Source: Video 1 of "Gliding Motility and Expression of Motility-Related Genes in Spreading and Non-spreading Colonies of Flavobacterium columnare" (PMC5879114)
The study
The authors work with Flavobacterium columnare strain B067, a bacterial fish pathogen that forms three colony types: rhizoid (Rz), rough (R) and soft (S). They image cells and colonies at low and high nutrient levels and measure expression of genes linked to motility and the type IX secretion system.

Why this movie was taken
It looks at individual cells rather than whole colonies. Rz cells were scraped from a low-nutrient agar plate (0.5xN Shieh: peptone and yeast extract halved), suspended in liquid medium of the same strength and placed in a chambered slide (ibidi ibiTreat). A companion movie uses the doubled-nutrient medium (2xN). Single greyscale panel from a laser scanning confocal microscope (488 nm laser, 60x water immersion objective); no fluorescent marker is mentioned. Playback is 4 times real speed; the frame interval is not stated, no clock is printed, and about half of the frames in the file are repeats. Scale bar 10 µm (black, lower right).

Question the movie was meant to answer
What do individual Rz cells from low-nutrient agar do at the slide surface, and do all cells behave alike?

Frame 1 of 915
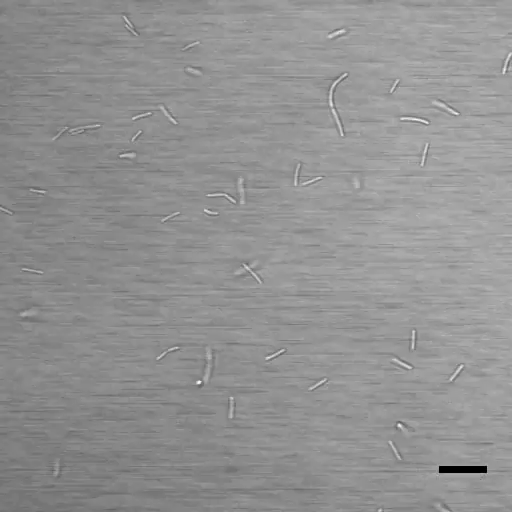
Flavobacterium columnare cells are thin, flexible rods without flagella that travel over surfaces by gliding. In the related F. johnsoniae, the type IX secretion system exports adhesins such as SprB to the outer surface, and a motor in the cell envelope, powered by the proton motive force, carries them along a looping track. An adhesin that grips the substrate turns that circulation into forward travel; poor grip can leave a cell pivoting, flipping or stuck. Rz cells from low-nutrient agar are being tested for how they use this machinery singly, without the support of a colony.

The population starts dispersed and already varied. Most rods are about 3 to 6 µm long and lie sharply focused in one plane, so they are probably resting on or close to the slide. Others are blurred along their length or at one end, which suggests cells floating above the surface or held by one pole with the other raised. Several cells bend, and one gently curved filament reaches about 14 µm; a slight narrowing near its middle may mark a division site, or two cells still joined end to end. Orientations look random, with only a few pairs touching or crossing. A single frame cannot show which cells are gliding, tethered or passively drifting; the contrast comes from the unlabelled cell bodies, so the adhesins themselves stay invisible.

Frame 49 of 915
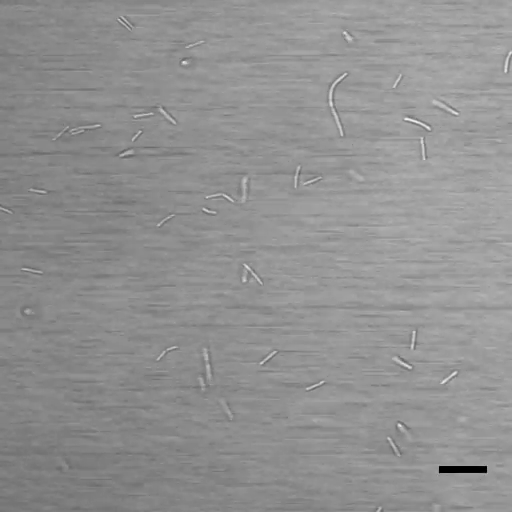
The population splits into held and mobile cells, and none yet shows clear sustained gliding. The long filament and several sharply focused rods keep their position and bend, so they are probably stuck to the slide; this also rules out the whole field drifting. Other focused cells shift only about 1 to 2 µm, in different directions, often turning as they go. The rod below the curved cell on the right swings past vertical while edging toward it. Such small moves fit thermal jostling of loosely attached cells as well as brief, weakly gripping gliding.

Out-of-focus cells reorient most. The blurred cell beside the fixed rod near the centre swings from crossing it to lying at a steep angle. Near the lower left filament, the bright spot gives way to a short blurred rod, so it was probably a cell standing on end that tipped over. Elsewhere, two blurred rods shrink to compact spots as they apparently tip upright. One-pole tethering could allow this pivoting, but free tumbling or motor-driven flipping remains possible.

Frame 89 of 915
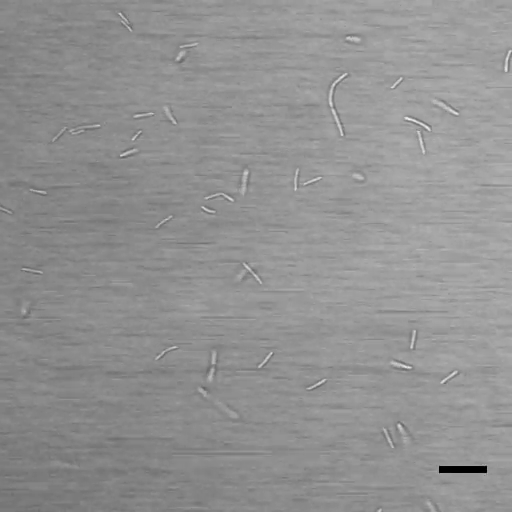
One-pole attachment now explains several of the reorienting cells better than free tumbling. The rod near the base of the upper-left cluster and one below the vertical rod at lower right each swing while the same pole stays put. Of the two cells earlier seen end-on as compact spots, one at upper left tips down into a short rod, and the one at far left starts to. The small cell by the blurred pair at lower left turns through almost horizontal, then briefly end-on, before lying at a new angle. Thermal motion or the gliding motor could drive these swings.

A few cells also shift about 1 to 2 µm roughly along their long axes. The rod under the curved cell keeps edging toward it, and two side-by-side rods at the upper left slide lengthwise into a staggered pair. Axial movement fits weakly gripping gliding, although these steps are still too short to exclude diffusion. The filament and many focused rods remain held, so the population is still mixed.

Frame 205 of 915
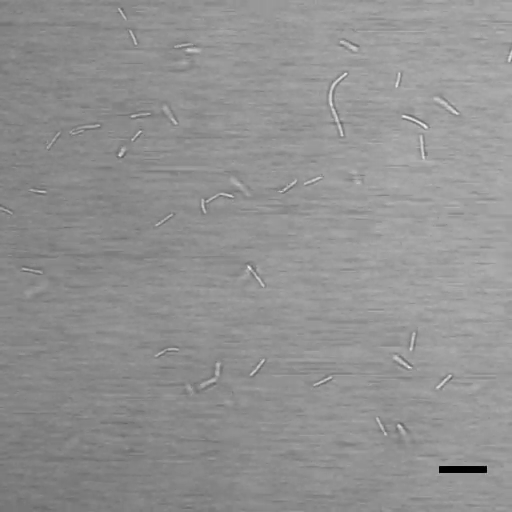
Lengthwise travel is becoming more convincing, though gliding is still unproven. The staggered pair at upper left separates progressively, one rod advancing about 3 µm while its partner shifts slightly the opposite way. The focused rod beside the blurred lower-right cell moves about 3 µm along its axis, and others move 1 to 2 µm along theirs in differing directions, arguing against shared flow. Weak adhesin-driven propulsion could do this, but slender rods also diffuse most easily lengthwise.

Contacts form and fail within the interval. The rod under the curved cell first reaches that cell's underside and keeps its tip there for roughly the first half of the interval, then backs away to leave a clear gap, so any adhesion between the two cells was weak enough to release. A rod right of centre slips lengthwise, then turns sharply late in the interval, as if a contact with the slide gave way or engaged.

One-pole pivoting continues in the upper-left cluster and below the vertical lower-right rod. The blurred pair at lower left bends at its junction, suggesting flexibly joined cells; its long blurred neighbour fades, probably leaving focus. The filament stays held.

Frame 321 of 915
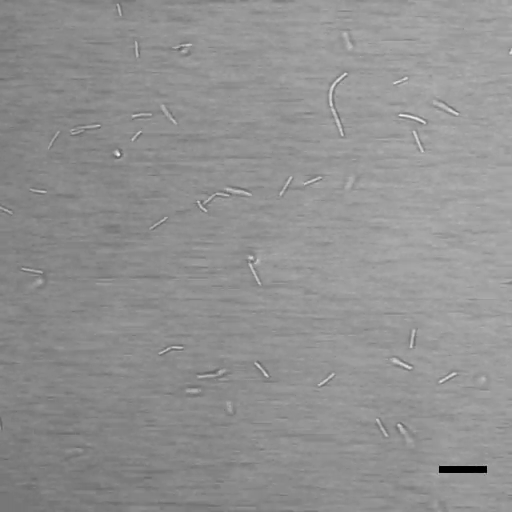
Turning and tipping now dominate over travel, so most mobile cells probably hold the surface too locally or weakly to convert adhesin movement into gliding. The rod right of the blurred lower-left pair turns steadily through vertical by roughly 80°, moving only about 1 µm. The rod right of the filament's upper end also turns one way by about 60°, sharply early on and then slowly to the end. In F. johnsoniae, the gliding motor spins cells tethered by their adhesin, at about 1.3 turns per second (PMC12239597); these single swings show no full rotations, so thermal turning remains possible.

One-pole attachment gains support: a cell in the upper-left cluster stands on end and stays compact in place, and the blurred cell at the central rod does likewise. Beside the bent central cells, another swings back and forth, an irregular motion closer to thermal wobble.

The separating rods near the upper-left edge continue apart, one advancing about 2.5 µm more and the other about 1 µm the opposite way, intermittently. The rod under the curved cell approaches again, confirming reversible movement, while the filament stays anchored.

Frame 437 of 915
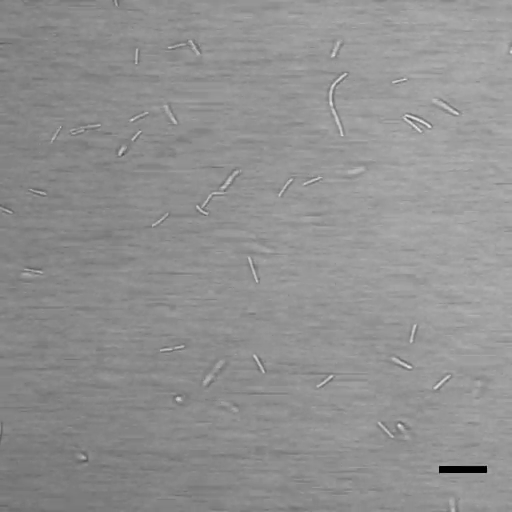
Contact between neighbours now shapes movement as much as contact with the slide. The rod under the curved cell meets that cell's near end, then closes to a narrow V over the rest of the interval, while the curved cell itself shifts about 1 µm. Adhesive cell surfaces probably hold the two together, although a chance encounter and thermal turning could also align them.

In the central cluster, the upper cell swings roughly 60°, mostly in the middle of the interval, with its inner pole kept beside the bent cell. The bent cell at lower left straightens to reveal a central notch, suggesting joined daughters with a flexible hinge. The nearby blurred pair also bends and then unbends as it swings.

The blurred cell by the central rod spreads out, fades and moves away, so its earlier one-pole hold was temporary or never existed. The separating upper-left rods each move about 1.5 µm further apart lengthwise, still compatible with weak gliding or diffusion.

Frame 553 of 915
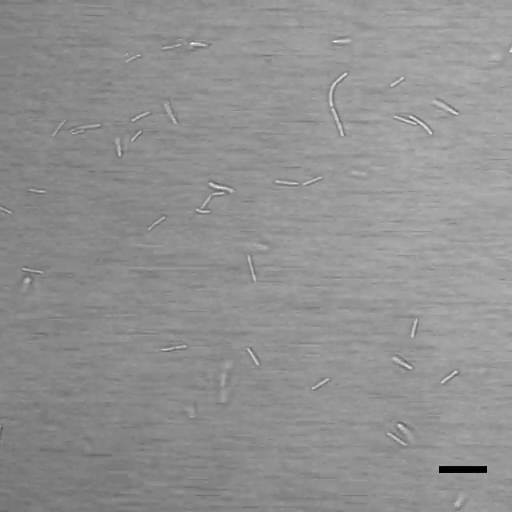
Contact between cells holds loosely and allows sliding, so the neighbours are not glued together. The rod paired with the curved cell goes from a V to side-by-side, then slips back lengthwise by about 2 µm until the two overlap only near their ends. Adhesins circulating on either surface could drive this by gripping the neighbour, but diffusion along a weak contact would look similar over so short a distance. In the central cluster, the upper cell turns more than 60° in the first half, then settles against the bent cell's upper arm. The cell by the far-left rod passes from one side of it to the other and back, standing on end late, so it is not fixed to that rod.

Turning still dominates elsewhere. The rod right of centre swings mostly one way until it lies nearly end to end with its stationary neighbour, and the blurred one above the filament turns about as far with partial reversals, more like thermal wobble. The focused rod beside the blurred lower-right cell again moves almost 3 µm, mainly lengthwise, but now back toward where it began, so this candidate for weak gliding reverses. The far-lower-left upright cell tips over and stays faintly visible out of focus, so it rises or loosens rather than clearly leaving. The filament stays anchored.

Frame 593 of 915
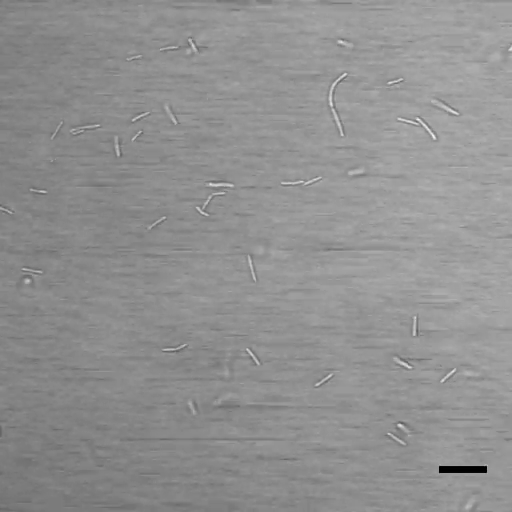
Cell-to-cell contacts keep being remade, and no focused rod travels more than about 1.5 µm, so weak, local attachment still explains the population better than sustained gliding. The curved cell, until now the steadier partner, shifts about 1.5 µm, mostly along its axis, and the neighbouring rod follows by less, so the rod's tip ends up against the curved cell's near end. Right of centre, the mobile rod slips about 1.5 µm lengthwise until it touches its stationary neighbour. Both steps could be brief adhesin-driven pulls or diffusion.

In the central cluster, the upper cell turns away from the bent cell's arm, so that alignment was loose, while the small cell at the other end pivots. The rod near the top left swings from nearly horizontal to steep, with reversals, which favours thermal wobble. The notched lower-left cell bends again at its notch, supporting flexibly joined daughters. The blurred pair stays joined end to end and roughly upright, while the separate long blurred cell just below it swings by about 50° toward horizontal, most of it late, so only the unattached neighbour is free to turn. The filament stays anchored.

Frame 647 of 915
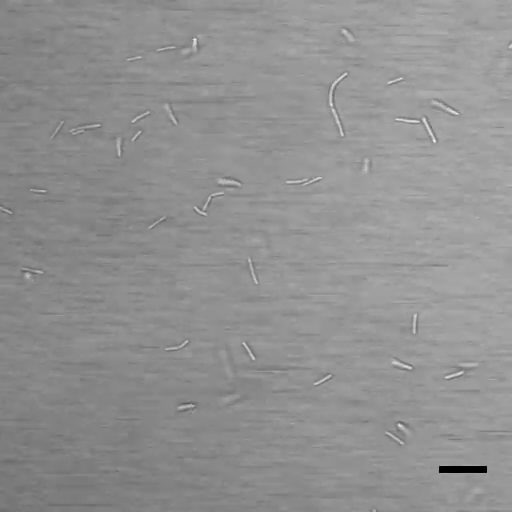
Contacts between cells keep turning over within one interval, which suggests reversible adhesion at both the slide and cell surfaces. The focused lower-right rod turns toward horizontal as a blurred neighbour comes up to its outer end. The two briefly line up almost end to end, then the neighbour turns and they overlap only loosely. The curved cell also swings steeper while keeping its upper end against the adjoining rod, so this contact behaves more like a pivot than a rigid bond. In the central cluster, the upper cell shifts about 1.5 to 2 µm away from the bent cell and blurs, probably lifting partly off the slide.

The short lower-left cell stands on end and then tips down at a new angle about 1.5 µm from where it began, which fits a loose or brief hold by one pole. The focused rod above it shifts about 1.5 µm lengthwise, still too little to separate weak gliding from diffusion. The cell beside the far-left rod remains on end within a micrometre or two of that rod, so it is loosely held there or trapped near the surface. The filament stays anchored.

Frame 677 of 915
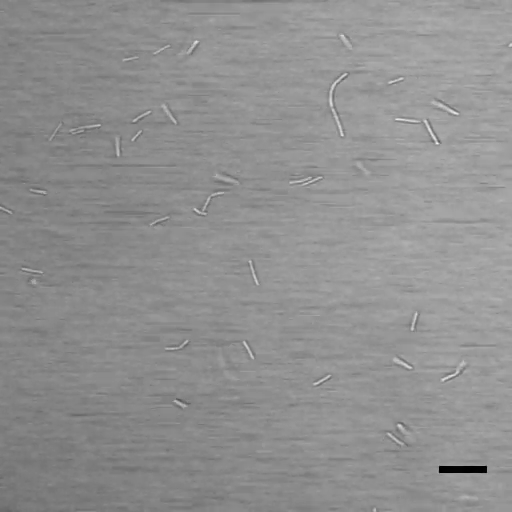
Most cells remain held within a micrometre or so, and the freer ones turn more than they travel, so attachment still limits movement. At lower right, the blurred neighbour swings from lying loosely beside the focused rod to meeting its outer end at an angle, remaking the contact as a pivot. Right of centre, the mobile rod slips about 1 µm lengthwise to overlap its stationary neighbour side by side. Adhesins gripping a cell surface could pull it there, but diffusion along a weak contact would look the same.

The short lower-left cell turns sharply early on and shifts about 1.5 µm, then only wavers, which weakens the case for a fixed one-pole hold. The upright cell by the far-left rod moves a similar distance away, so it was not firmly bound to that rod. The cell near the filament's lower end shortens as it tips, then lies down at a new angle, still blurred, while the filament stays anchored.

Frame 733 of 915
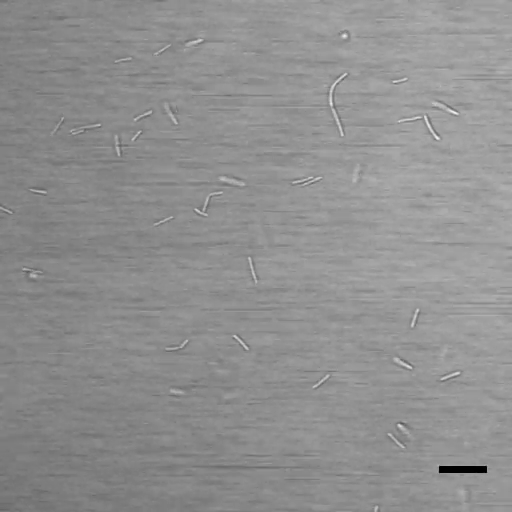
Grip strength still sets what each cell can do: weakly held cells tip, turn or leave, while the filament stays anchored. The cell above and right of the filament rises steadily from a short rod to a compact end-on spot near its former upper end, fitting a hold by one pole. The short lower-left cell also stands up and then tips back down, but about 2.5 µm away, so it had no fixed polar anchor.

Contacts differ too. The blurred neighbour at lower right stands on end, loses its focused partner and fades from focus, while the partner stays. The rod beside the curved cell keeps its tip there as the angle between them changes and the curved cell flexes, again like a pivot.

The focused rod below centre advances gradually about 2 µm, largely lengthwise, while turning slightly. That is a candidate for weak gliding, but several loose cells shift the same general way and others do not, so diffusion or slight local flow remains possible.

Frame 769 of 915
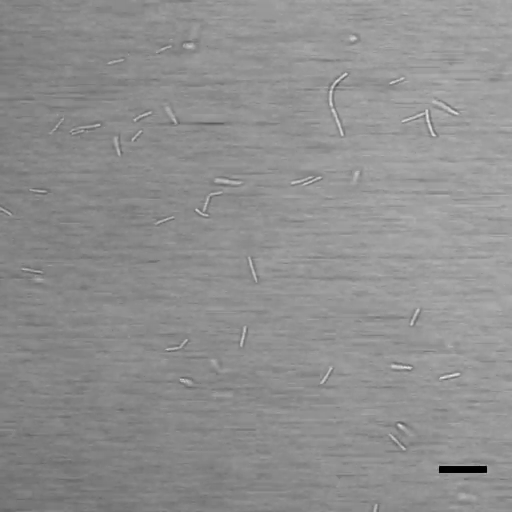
Attachment still lets loosely held cells turn and tip more than travel. The focused rod below the long central rod turns more than 50° in one direction, fastest late as it passes vertical, while its middle shifts only a little over 1 µm. A local contact under motor torque could do this, but so could thermal rotation. The next focused rod, toward the lower-right group, instead moves almost 2 µm along its own axis while that axis steepens by about 20°, a path that fits weak gliding better than sideways drift, though it is short.

The end-on cell above and right of the filament drifts nearly 2 µm while still upright, which weakens the earlier reading of a fixed polar hold. The short lower-left cell moves about 2.5 µm, briefly stands on end and tips down again. At the top left, one rod slips about 1.5 µm lengthwise away from its neighbour. These differing directions argue against shared flow, without proving gliding.

The curved cell and its neighbour narrow their angle by about 25° while their touching poles shift together by about 1 µm, supporting a flexible adhesive contact. The filament and side-by-side pair stay held.

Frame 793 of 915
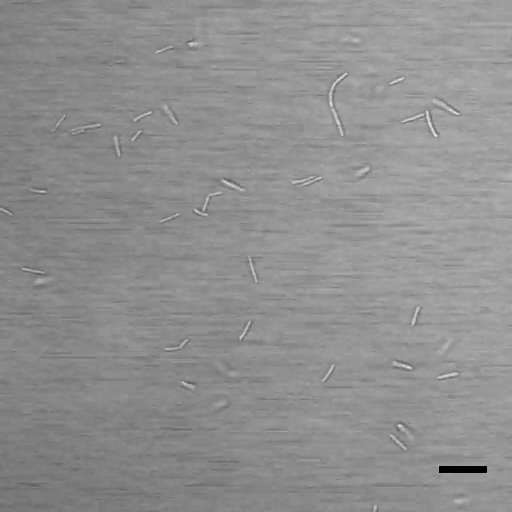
Weakly held cells keep turning and tipping with little net travel, while the filament, the side-by-side pair and the curved cell with its neighbour hold their places. The focused rod below the long central rod continues in its earlier direction, past vertical by a further 20° or so, as its middle shifts just over 1 µm. Sustained one-way turning fits motor torque at a local contact, but this modest arc could still be thermal.

The blurred cell right of the side-by-side pair swings more than 50° by mid-interval, shortening briefly on the way as if tipping, then mostly wavers. Its middle shifts about 1.5 µm, so it is probably loosely held or free just off the focal plane.

Cells also change height. The upright cell near the filament's upper end spreads and fades early; detachment is possible, but defocus alone would look the same. The farther of the separating upper-left rods keeps its place and angle. The rod left of the central cluster slips about 1 µm lengthwise, too little to establish gliding.

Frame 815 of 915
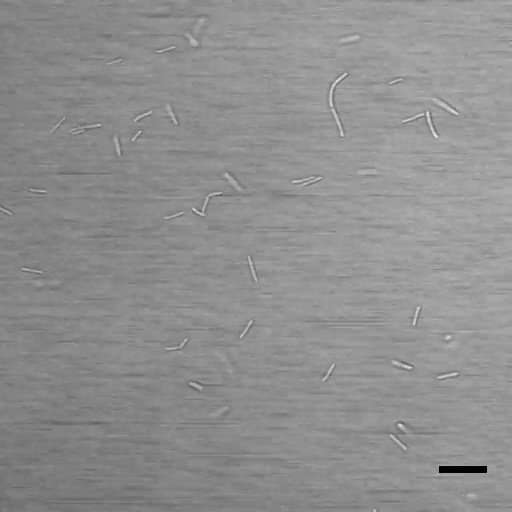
Reversible, weak contact continues to let loose cells tip and turn without sustained travel. In the central cluster, the upper cell steepens by about 20° and blurs, mostly in the second half, probably lifting partly off the slide. The faint cell above the lower-right rods tips onto end by mid-interval, close to its former upper end, and stays compact; a brief polar hold would explain this, but so would free tipping. The blurred cell at the far-left rod lies flatter and fainter beyond that rod's inner end, so it is dropping out of focus rather than staying upright.

The one-way turn of the rod below the long central rod nearly stops, so motor torque, if it contributed, did not produce continued spinning. The rod left of the central cluster slips about 1 µm, mainly lengthwise toward the cluster, and the short lower-left cell moves nearly 2 µm while its angle wavers. Neither separates weak gliding from diffusion. The filament and side-by-side pair remain held.

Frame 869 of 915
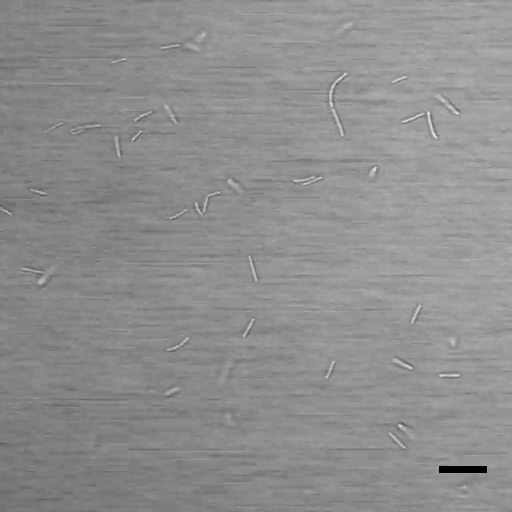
The short lower-left cell now makes the longest run yet, about 5 µm, fairly steadily toward the far left, while most other cells stay within a micrometre or two. Its axis turns roughly 50 to 60° through horizontal, and other loose cells move differently, so shared flow is unlikely. This is a candidate for gliding, but the cell stays blurred and changes tilt, so free diffusion near the slide remains possible.

The blurred cell right of the side-by-side pair swings steep, partly back, then steep again while hardly travelling, which favours thermal tumbling over steady motor torque. The notched lower-left cell straightens late, again fitting joined daughters with a flexible hinge.

In the central cluster, the small cell turns about 35° with its lower end kept against the bent cell, so that contact acts as a pivot. The blurred cell already lying by the far-left rod's inner end comes back into sharper focus and swings steeper, one end brighter and probably closer to the slide, though defocus hides whether the two touch. The filament, the side-by-side pair and the curved cell with its neighbour stay held.

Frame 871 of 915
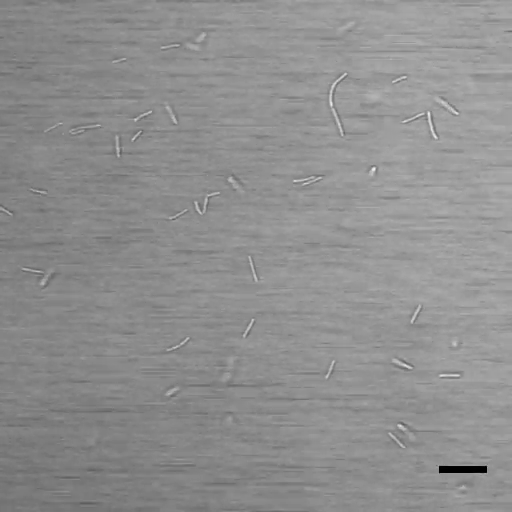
The population does not visibly change over this very short step. The filament, the side-by-side pair, and the curved cell with its neighbour keep their positions and angles, as expected for firmly held cells. The loose cells have only small changes in position or focus. The blurred cell below centre and the one beside the far-left rod change a little in sharpness and outline, which slight tilting or height changes near the slide would explain, but this is too small to count as a new event. No cell makes a measurable run, so the interval adds no evidence for gliding, and the short lower-left cell's recent travel does not visibly continue here.

The filament keeps a narrow notch between its curved upper part and straighter lower part in both frames. This supports the earlier suggestion of a division site or two cells still joined end to end, though separation is not seen.

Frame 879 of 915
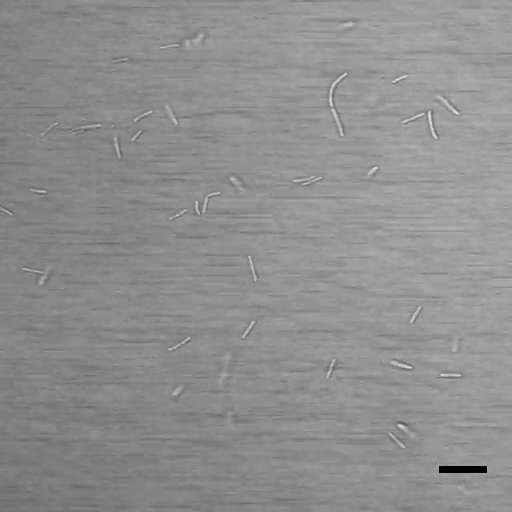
The loosely held cells rock and tip in place while the filament, the side-by-side pair, and the curved cell with its neighbour stay fixed, so weak attachment still allows rotation without lasting travel. The cell right of the side-by-side pair tips from nearly end-on to a short slanted rod, mostly early, with its middle moving less than 1 µm. The faint cell above the lower-right rods also changes from a spot to a short, blurred rod. Loose polar contacts or free thermal tipping near the slide could explain both.

In the central cluster, the small cell turns until almost parallel with the bent cell's lower arm, and their lower ends part slightly; the earlier pivot contact was therefore temporary. The short lower-left cell steepens and drifts back about 1 µm, partly reversing its recent run, which weakens that run as evidence for directed gliding without excluding a motor reversal. The notched lower-left cell straightens, consistent with a flexible junction between daughters.

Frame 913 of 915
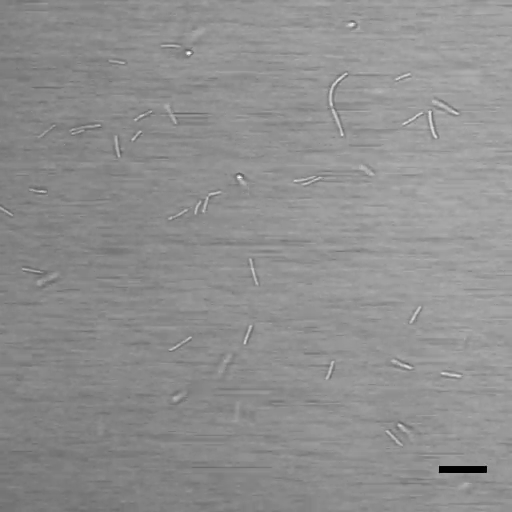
The movie ends with the population still divided: firmly held cells stay put, while loosely held cells rotate and change height without sustained gliding. The cell right of the side-by-side pair swings steadily in one direction, roughly 80° through horizontal, as its middle moves only about 1 µm. Motor torque at a local contact could produce this, but so could thermal turning, and its earlier reversals favour the latter.

Tipping is frequent. The blurred cells at the top, one beside the rod on the left and one farther right, become compact end-on spots. The upper cell of the central cluster does so late, near its former upper end, which fits temporary polar contact or free tipping. The faint cell above the lower-right rods brightens and then dims as it shifts by about 1 µm, so it moves in height as well and had no fixed polar hold.

In the cluster, the small cell swings parallel to the bent cell's lower arm, exchanging contact at their lower ends for closer upper ends. The filament remains anchored and undivided. Cells clearly differ in attachment, but the mechanism driving the loose ones remains unresolved.

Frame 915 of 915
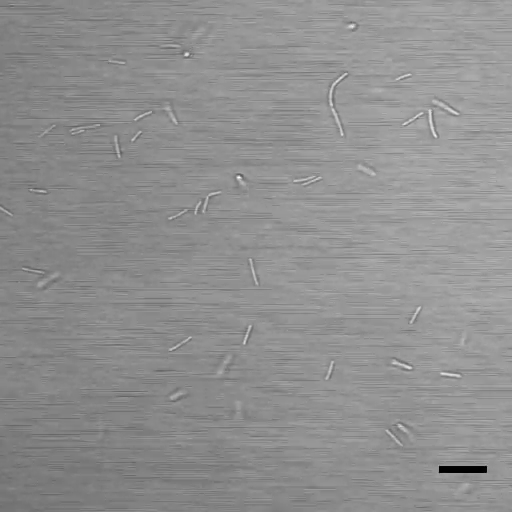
The population does not visibly reorganise over this last, very short step. The filament, the side-by-side pair, and the curved cell with its neighbour keep their positions and angles, and the small cell stays parallel to the bent cell's lower arm. The upper cell of that cluster remains nearly on end, so its tipping lasts at least briefly. The faint cell above the lower-right rods is still there as a dim short rod. Other loose cells change only slightly in focus or by less than about 0.5 µm, within ordinary jitter.

Over the whole movie, these Rz cells do not behave alike. Some stay within about 0.3 µm of one place; others pivot or tip; and a few focused rods slide several micrometres, almost wholly along their own axes. The vertical lower-right rod, for instance, creeps about 5 µm lengthwise, and one of the separating upper-left rods ends about 7 µm from where it began. Differences in adhesion probably underlie this split. Such axial sliding is more directional than free diffusion of a rod should be, so weak, often reversing gliding is plausible, but no cell sustains it and the movie does not identify the force.

